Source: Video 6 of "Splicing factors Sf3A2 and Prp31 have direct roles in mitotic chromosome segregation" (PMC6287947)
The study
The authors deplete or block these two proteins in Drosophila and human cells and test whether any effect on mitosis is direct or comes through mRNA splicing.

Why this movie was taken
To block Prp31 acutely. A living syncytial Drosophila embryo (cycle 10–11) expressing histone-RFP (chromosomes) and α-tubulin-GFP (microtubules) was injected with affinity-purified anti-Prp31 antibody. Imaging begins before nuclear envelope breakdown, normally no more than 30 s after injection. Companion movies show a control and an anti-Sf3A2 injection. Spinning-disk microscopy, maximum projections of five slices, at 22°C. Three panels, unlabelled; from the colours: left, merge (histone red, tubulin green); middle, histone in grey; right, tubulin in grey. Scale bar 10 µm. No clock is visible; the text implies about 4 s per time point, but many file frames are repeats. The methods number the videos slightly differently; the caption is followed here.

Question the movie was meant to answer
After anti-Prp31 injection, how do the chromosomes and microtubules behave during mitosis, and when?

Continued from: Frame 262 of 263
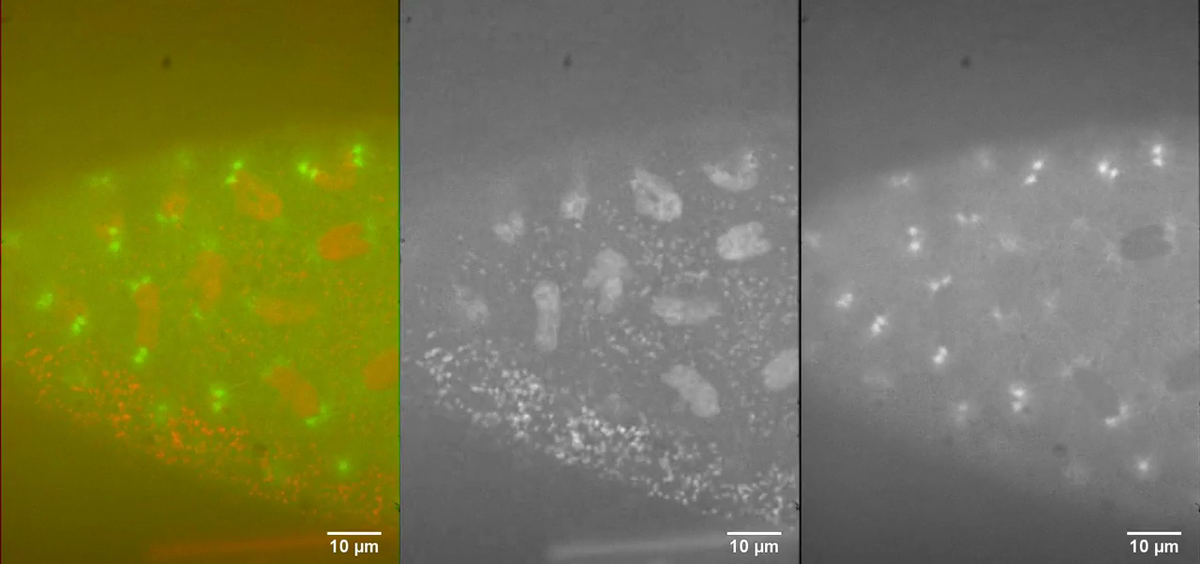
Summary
Nuclei of the syncytial embryo share one cytoplasm, so they enter and leave mitosis nearly together. At frame 1 they were still closed, excluding α-tubulin-GFP, with centrosomes already separated. Tubulin entered between frames 9 and 10, and bipolar spindles stood by frame 24. Chromosomes gathered at the spindle equators from frame 28 and by frames 36–48 formed ragged bands as thin as the control's. Robust spindles then held these reshuffling bands until about frame 156. From about frame 160, roughly 300 s after tubulin entry, chromosomes stretched along the spindles to about twice their earlier spread, levelling off near 184, but neither parted nor were carried apart: the poles stayed 12–13 µm from each other. By frame 192 microtubules had thinned near some poles. Equatorial bundles weakened steadily and were gone by about 220, centrosomes resolved into doublets by 230–244, and chromatin smoothed. From about frame 250, at least three undivided, irregular nuclei again excluded tubulin, implying re-formed envelopes. Each time point fills two file frames, so at about 4 s per time point the whole movie lasts just under nine minutes. Poor attachment keeping the checkpoint active is one possible cause of the delay, but neither was labelled.

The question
After anti-Prp31 injection, envelope opening, spindle assembly and congression proceed. Anaphase-like stretching starts near 300 s, against about 165–185 s in the mock-injected companion, takes about twice as long and never yields two sister groups (frames 160–196); nuclei end as single undivided masses (230–262). Spindles stay bipolar through the delay, miss the control's elongation to 17–19 µm, then disassemble during exit while asters persist.

The movie, with its control, answers the descriptive question for sequence and approximate timing; the 4 s interval is taken from the text and the control's clock. Chromosomes look irregular, but control bands are ragged too, and scatter along the spindle is no greater than in the control, so a lasting alignment failure is not shown. The movie cannot show whether the delay is checkpoint-dependent, whether kinetochores are attached, or whether the antibody acts only on Prp31. Failure within one mitosis supports a direct role; excluding splicing needs independent evidence.

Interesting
1. Centrosomes split around undivided chromatin (frames 230–262; about four around one nucleus at 244). Centrosome and cytoplasmic cycles may continue without segregation. I am fairly confident of the doublets, less of their centriole content. Centriole markers and imaging of the next mitosis, looking for multipolar spindles, would test this.

2. Chromosomes stretch along the spindle without separating (frames 160–196), in shapes like those of control chromosomes at anaphase onset. This looks like a slow anaphase that stalls, with sisters bridged, entangled or not fully released by cohesin; arms drawn out by misattachment remain possible. The stretching is clear; its cause is uncertain. Labelled kinetochores, a cohesin-cleavage reporter and cyclin B-GFP would distinguish them.

3. Microtubules thin near the poles before the equatorial bundles vanish (frames 192–220), and the poles never move apart. Control spindles show a similar bar stage between separated chromosomes, so exit may dismantle kinetochore fibres first in both, while elongation fails here. Confidence is moderate, because the embryo rolls through focus. Kinetochore and pole markers with deeper z-stacks would test it.

